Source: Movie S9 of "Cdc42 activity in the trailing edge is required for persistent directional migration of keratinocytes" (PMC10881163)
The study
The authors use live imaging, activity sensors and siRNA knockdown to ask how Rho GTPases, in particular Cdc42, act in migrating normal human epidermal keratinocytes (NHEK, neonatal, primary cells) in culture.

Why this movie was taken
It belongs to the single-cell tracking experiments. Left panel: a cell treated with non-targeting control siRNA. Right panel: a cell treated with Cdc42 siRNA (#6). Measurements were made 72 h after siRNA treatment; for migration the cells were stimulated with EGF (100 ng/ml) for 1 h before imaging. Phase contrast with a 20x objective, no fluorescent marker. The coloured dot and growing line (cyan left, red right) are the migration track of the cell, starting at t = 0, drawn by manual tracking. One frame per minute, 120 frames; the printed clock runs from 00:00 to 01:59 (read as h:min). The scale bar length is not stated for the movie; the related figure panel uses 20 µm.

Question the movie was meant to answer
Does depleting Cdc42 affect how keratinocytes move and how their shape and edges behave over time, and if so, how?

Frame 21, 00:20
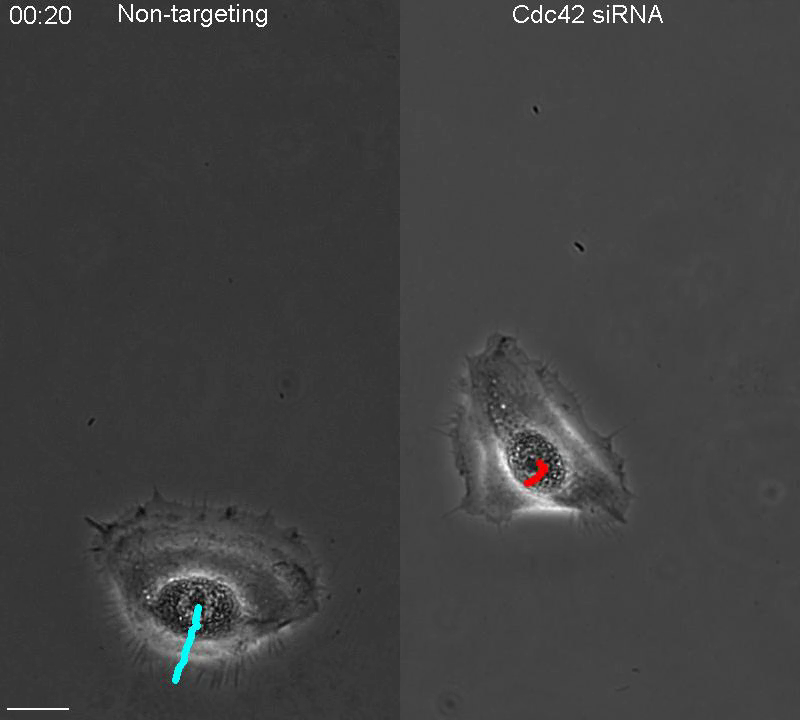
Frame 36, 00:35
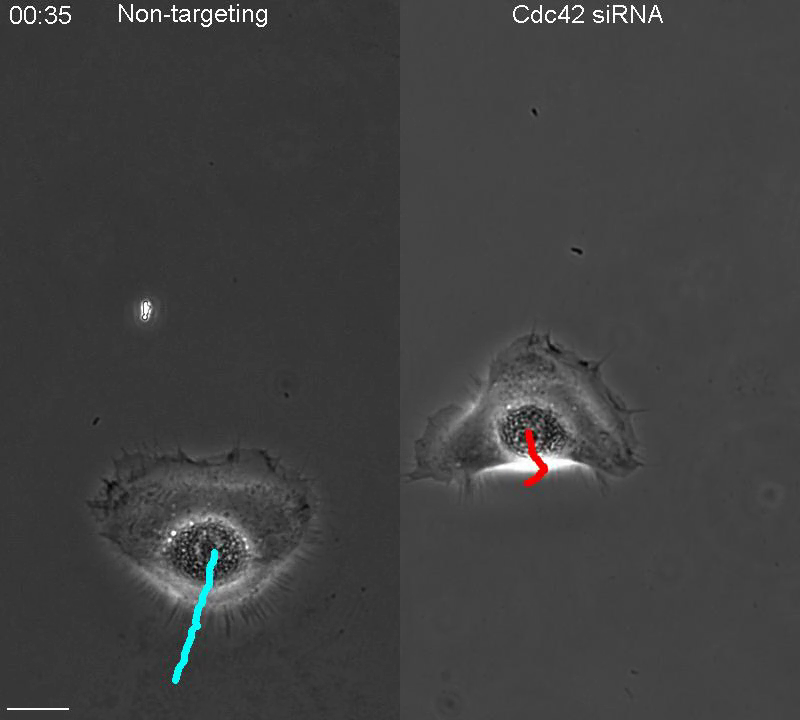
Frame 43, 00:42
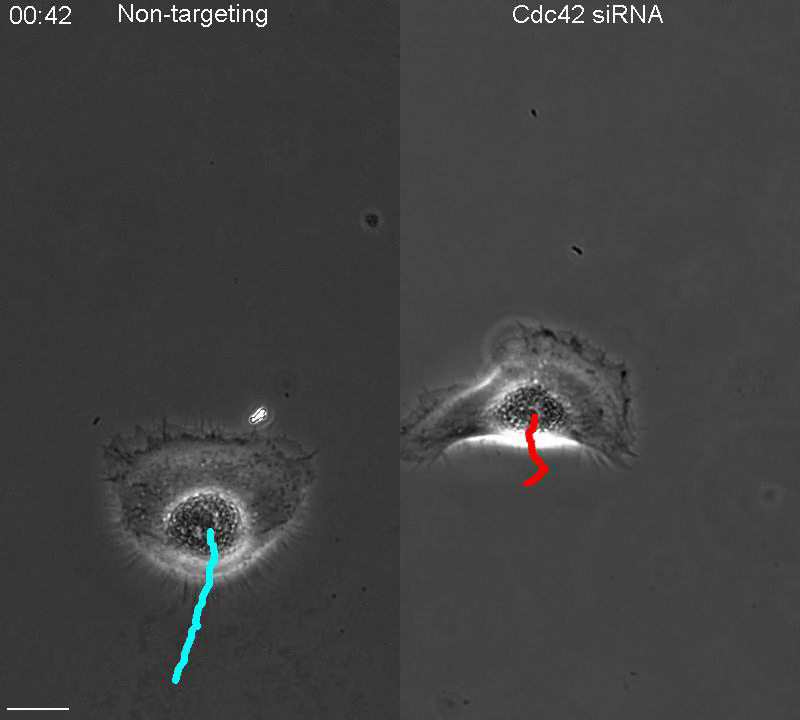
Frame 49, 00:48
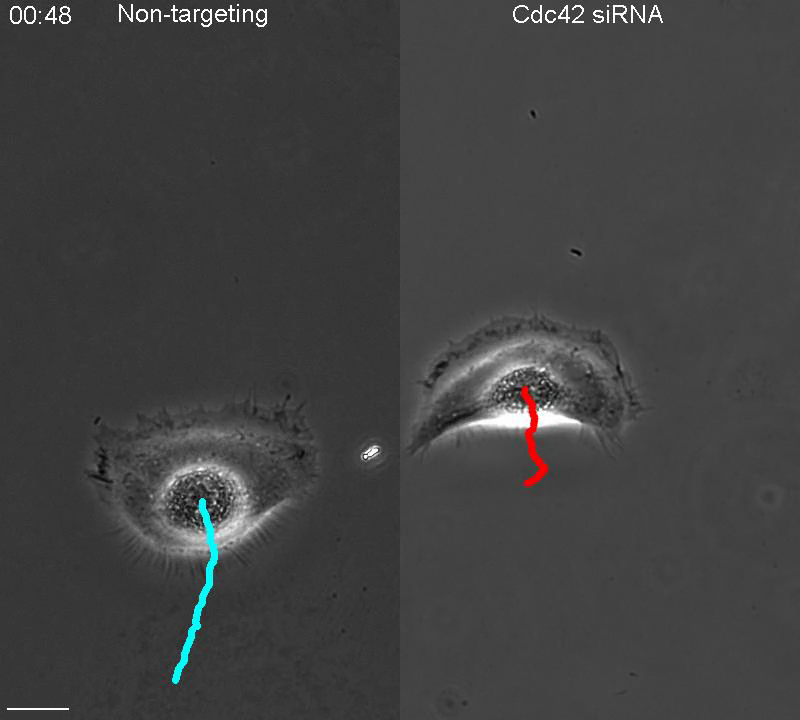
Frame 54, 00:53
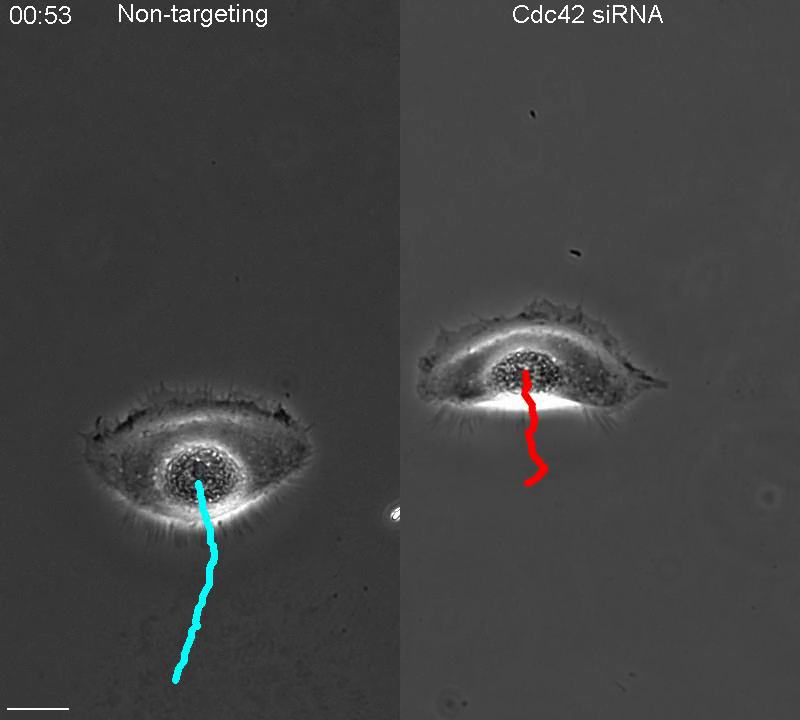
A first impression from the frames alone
Both rear breakouts resolve in the same way: the new lobe becomes a flank, and the edge between it and one old end becomes the new rear. Seen: the first lobe appears around 00:08 and the second around 01:09, each beside or beneath the nucleus. Neither lobe becomes the new leading edge. Each time a concave or straight bright margin forms between the lobe and one old tip, the nucleus moves away from it, and the lobe ends as an arm or tapering flank. The turns have opposite hands, so the final axis resembles the starting one: bright rear and long axis in frame 120 lie roughly as in frame 1. Inference: a breakout may turn the cell by splitting one long rear into two segments, one of which wins, and not by seeding a rival front. The notes treat the breakouts as rear failure but do not explain this shared geometry. Only two events in one cell.

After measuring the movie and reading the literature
Rear bulges become side wings as cells turn
In one skin cell depleted of Cdc42, a bulge broke out of the rear edge twice, and in both events one half of the old rear kept retracting, the other half reversed and joined the front, and the bulge ended as a side tip of the turned cell.

What cannot be tested comes first. There is one depleted phase-contrast cell, with two events and no contraction or Rac marker. Cause, mechanism and generality are open.

A migrating keratinocyte is a crescent: broad protruding front, long retracting rear, two side tips. This Cdc42-depleted cell loses its rear twice. In 2 of 2 events the bulge that breaks out ends as a side tip.

In the first event a lobe appears by frame 9 near mid-rear. The half-rear below it goes on retracting without a pause; the half above it retracts until frame 13-15, then turns round and protrudes. By frame 45 the lobe is the left arm. In the second event a lobe appears at frames 70-71 beneath the nucleus. The left half retracts throughout; the right half reverses at about frames 73-75 and merges with the front, and the lobe becomes the lower-right wing. The turns have opposite hands, and the long axis ends 23 degrees from where it began. Drift is far too small to matter.

Some measurements cut against the first reader's wording. The front-facing side of each lobe does join the leading edge, so 'flank, not front' applies to the lobe tip. The nucleus moves briefly towards the second lobe. In the second event the winning side starts retracting about 4 minutes before the lobe is seen, so the lobe may follow the asymmetry and not cause it. A coarser halo index dims first on the winning half, at odds with the edge-local measure.

The best reading is that one rear is split and one half keeps going. It resembles a model in which small asymmetry along a wide rear turns the cell. But with the front intact, a mid-rear bulge can only be withdrawn, reverse the cell or become a side tip. The shared geometry may be little more than that, and two events would agree by chance one time in three if outcomes were equal.

No complete repeat was found in 4 other movies, mostly too short. One untreated keratinocyte in Movie S3 grows a lobe beside its rear that becomes the end of a wider rear, so loss of Cdc42 may not be needed.

The source already reports the main biology. Figure 4D shows the second event, labelled as ectopic protrusion then change of direction; figure 4E shows about four times more such protrusions with depletion. Lobe fate and the site of the next rear are not scored.

So this is a correct, slightly finer description of a published behaviour. Scoring lobe fate in the authors' more than 61 tracked cells per condition would test it.

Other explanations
1. Geometric near-necessity: with the front intact, a mid-rear lobe can only be withdrawn, reverse the cell, or become a side tip. For: 2 of 2 events fit, and the filled half joins the front. Against: withdrawal was possible and did not happen. Likelihood that it explains most of the shared pattern: 0.6 (overlaps with the best explanation).

2. The asymmetry comes first and the lobe is a by-product. For: in event 2 the winning side retracts from frames 65-67, before the lobe. Against: in event 1 its retraction starts together with the lobe (frames 9-11). Likelihood 0.3.

3. The lobe seeds a rival front. For: its front-facing side advances, and the nucleus briefly moves towards it in frames 73-78. Against: lobe site retracts and sustained motion never points along it. Likelihood 0.15.

4. Ordinary keratinocyte turning not specific to Cdc42. For: controls average about 0.25 ectopic protrusions per cell (figure 4E), and 1 untreated S3 cell shows a related change. Against: about 1.0 per cell with siRNA #6. Likelihood that the geometry is not Cdc42-specific: 0.6.

5. Drift or display artefact: about 12 px of drift over the whole movie against changes of 40-117 px. Below 0.02.

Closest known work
Nearest: PMC10881163 (source, opened): same cell, rear protrusion followed by a turn. Left as new: only how the turn resolves (one half-rear keeps retracting, the other reverses, lobe becomes a wing), in 2 events.

PMC5705165 (opened, passages): model in which a wide concave rear is unstable to slight myosin asymmetry and the cell turns. Same: asymmetry within one rear sets turning. Differs: fish keratocyte model, no lobe, steady rotation.

PMC8595366 (opened, passages): HL60 rear contractility resists becoming a front; reversal is a multi-step tug-of-war. Differs: channels, forced reversal.

PMC4766498 (opened, passages): ROCK inhibition induces protrusion in isotropically spread fibroblasts.

PMC6635457 (opened, passages): myosin phosphatase control alters persistence; no rear-lobe fate in the passages read.

PMC9563996, PMC6799977, PMC2645504, PMC3914813, PMC12757058: titles and openings only. Mohl et al. 2012, cited by the source, was not found. Fish keratocyte rear steering and fibroblast pivoting papers are recalled, not opened, so prior description there cannot be excluded.

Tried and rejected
First texture segmentation: loose outlines, caught the track line. Halo-weighted rear angle: unreliable in the control and where the overlay tip was lost. Nucleus-centred halo sectors: suggested both halves dim and then one recovers; replaced by edge-local measurement from a fixed centre, which shows uninterrupted retraction of the winning half, so the 'dim then recover' reading is dropped. Lobe position as predictor of the winning half: near mid-rear both times, no prediction. S2 siRNA #6 as a repeat: ambiguous. The disturbance at the left rear at frames 67-69 did not grow into a lobe and was not counted.

